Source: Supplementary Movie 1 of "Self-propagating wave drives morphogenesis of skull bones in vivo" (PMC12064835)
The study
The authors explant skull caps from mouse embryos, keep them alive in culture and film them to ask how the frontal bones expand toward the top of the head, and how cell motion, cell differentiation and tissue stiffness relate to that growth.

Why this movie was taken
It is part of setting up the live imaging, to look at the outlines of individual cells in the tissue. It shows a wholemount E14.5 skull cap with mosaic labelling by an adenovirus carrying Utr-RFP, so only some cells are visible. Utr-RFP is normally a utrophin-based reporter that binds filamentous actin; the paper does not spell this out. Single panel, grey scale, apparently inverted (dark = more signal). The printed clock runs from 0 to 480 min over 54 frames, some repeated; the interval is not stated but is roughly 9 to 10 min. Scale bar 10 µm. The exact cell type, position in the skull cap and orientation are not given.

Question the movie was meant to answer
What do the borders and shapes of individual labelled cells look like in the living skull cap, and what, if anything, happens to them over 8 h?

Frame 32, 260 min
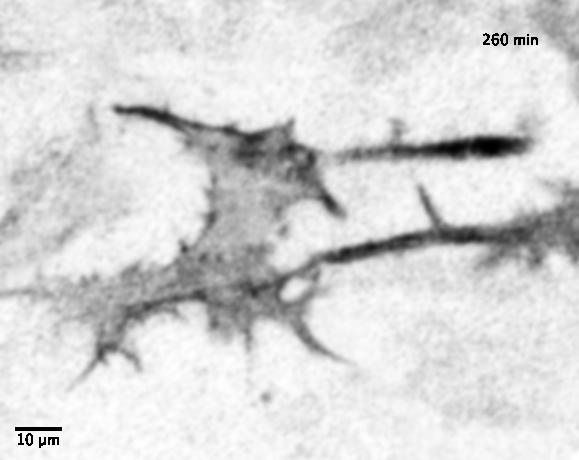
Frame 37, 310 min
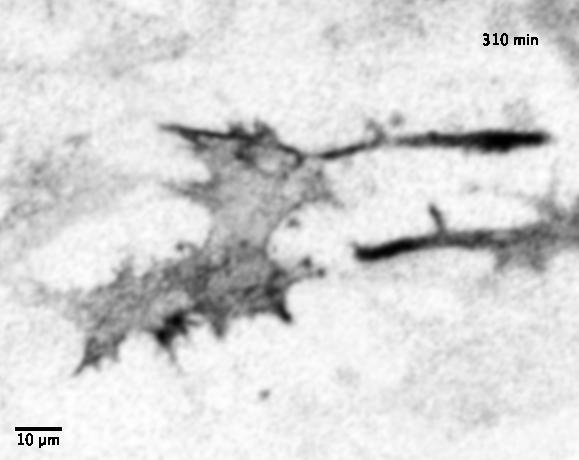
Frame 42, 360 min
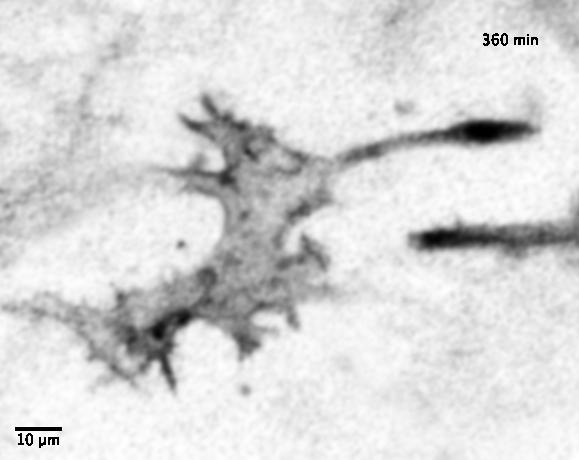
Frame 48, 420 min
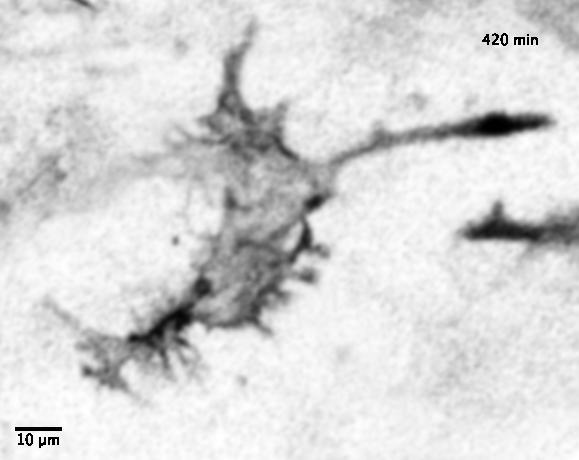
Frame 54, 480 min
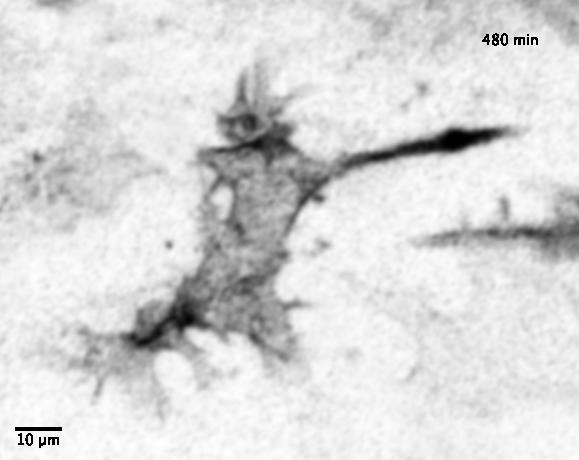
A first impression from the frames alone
Retracting edges seem to leave stationary actin-positive dots in the tissue. Frames: after the cable contact opens at 270-280 min, a few dots stay near the break through about 320 min while the cable end moves away. A dot in the opposite concavity, clear by 340 min, stays nearly fixed through most of the remaining film although the nearby edges reshape. After the window-enclosing strand detaches on the cable side (430-450 min), small dots remain just off the margin. Established: migrating cells can shed retraction-fibre fragments or migrasomes. Inference: this mesenchymal cell may leave membrane or adhesion remnants as it remodels in native tissue, which could mark paths or pass material to neighbours. Debris and out-of-plane tips of intact processes are not excluded.

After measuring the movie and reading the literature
A skull cell may leave a fragment behind
In living embryonic mouse skull tissue, one of five followed dots appears to be the tip of a cell projection that broke off as the cell edge pulled back and stayed nearly in place for over two hours; a second may be the same, two stayed joined to the cell, and one was there before.

What cannot be tested comes first: there is one view, one channel and a ten-minute step, so a link out of plane cannot be excluded, and nothing identifies the dots chemically.

A labelled cell in the embryonic skull cap constantly extends and withdraws processes. The first reader proposed that retreating edges leave stationary actin-positive dots. I followed five dots: one is clearly left behind, one probably, two stay connected and one predates any visible shedding.

The good case lies in the concavity. A knob sits on a short stalk at frames 37 and 39 and stands alone at frame 40. It remains in all 15 later frames, 140 minutes, moving about 2.6 µm, with a width of 1.3-1.8 µm. While attached, knob and cell join at grey level 78-88; afterwards at 14-40. In ten of 15 frames that is below the 95th percentile of local background, but in five it is above, and at frame 51 above the 99th, so a faint tether remains possible. A larger blob on the cable side separates at frames 49-50 and holds position for five frames, with possible faint bridges.

The rest counts against the claim. Dots at the broken cable contact are strand tips, stay connected, and become an attached forked process. The window dot is also connected. A dot below the cell seems present from the start, has no visible parent, drifts about 11 µm, and is touched and released by a process. So dots can exist without a seen retraction, and none is strictly fixed. Tissue flow could not be measured reliably.

My explanation, by inference, is that an anchored process tip was cut off during retraction, about 65% likely for the clear case. The cause of the cut, migrasome identity, path marking and transfer to neighbours are untested, and virus or explant stress is not excluded. 'Actin-positive' rests on the usual nature of Utr-RFP; free reporter in cytoplasm would look alike.

The paper cites this movie only to say that membranes are too complex to separate cells. Its Figs 1, 2 and S3 do not show the experiment, and supplement and review searches found nothing. The other four movies carry unsuitable labels.

The process is known. Cultured trabecular meshwork cells cleave anchored filopodial tips, leaving actin-rich vesicles. Cultured chick cranial neural crest leaves 0.3-2 µm migrasome-like puncta; migrasomes of 0.5-3 µm last about 400 minutes. Only the setting, an embryonic skull explant, would be new, and it rests on one clear and one probable event in a single cell.

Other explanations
1) Tip of an intact process, thin tether or out-of-plane link. For: A dims at frames 49-52 and recovers, so focus changes; A exceeds background 95th percentile connection in 5 of 15 frames and the 99th at frame 51; B and C, which looked like dots, were connected; D has possible bridges. Against: no tether in 10 of 15 frames while the nearby edge reshapes and A keeps its place. Likelihood 0.25 for A, 0.45 for D.
2) Pre-existing debris or a fragment from another cell. For: dot L predates visible shedding and lies apart from the cell. Against for A: a knob on this cell's stalk one frame earlier. Likelihood 0.1 for A; favoured for L, along with an earlier unseen shedding.
3) Noise, drift or compression. Against: A detected in 15 of 15 frames, fitted amplitude 61-146 over background near 15, steady size. Likelihood below 0.02.
4) Explant stress, light or adenoviral overexpression promoting fragmentation: compatible with real detachment, not excluded, no control available. The cell keeps remodelling through 8 h.

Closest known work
Nearest: PMC7693753 (opened): cultured human trabecular meshwork cells with SiR-actin; anchored filopodial tips are cleaved, leaving actin-rich vesicles while the filopodium retracts. Same: actin label, tip left in place, retraction. Differs: netarsudil-treated cells on a substratum; here an embryonic skull explant without drug. What is left as new is only the setting, with 1 clear and 1 probable event.
PMC9270958 (opened): cultured chick cranial neural crest cells leave retraction fibres and 0.3-2 µm puncta with migrasome markers, some taken up by neighbours. Same: related cranial mesenchymal lineage, overlapping size. Differs: 2D culture, chick, earlier stage, marker-based.
PMC11103717 (opened): migrasomes are 0.5-3 µm, at tips or crossings of retraction fibres, lifespan about 400 min. Size and persistence here are compatible; markers are missing.
Search abstracts only: PMC8448080 and PMC10585809, vesicle shedding from protrusions and filopodial tips; PMC6759523, live imaging of bone cell dendrite extension and retraction, no shedding in the opening shown.

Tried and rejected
Break-site dots (C) as left-behind material: rejected, connected and later part of an attached process. Window dot (B): connected. Dot L as a shed tip: a process reached that area at frames 8-9, but a faint spot seems present at frames 6-7, so origin unknown. Whole-field drift: three background regions disagreed (-33, -19, -8 px in y), so 'stationary' cannot be corrected for tissue flow; A and L both drift leftward. Density against distance: counts repeat the same few dots, suggestive only. Repeats in other movies: unsuitable labels.

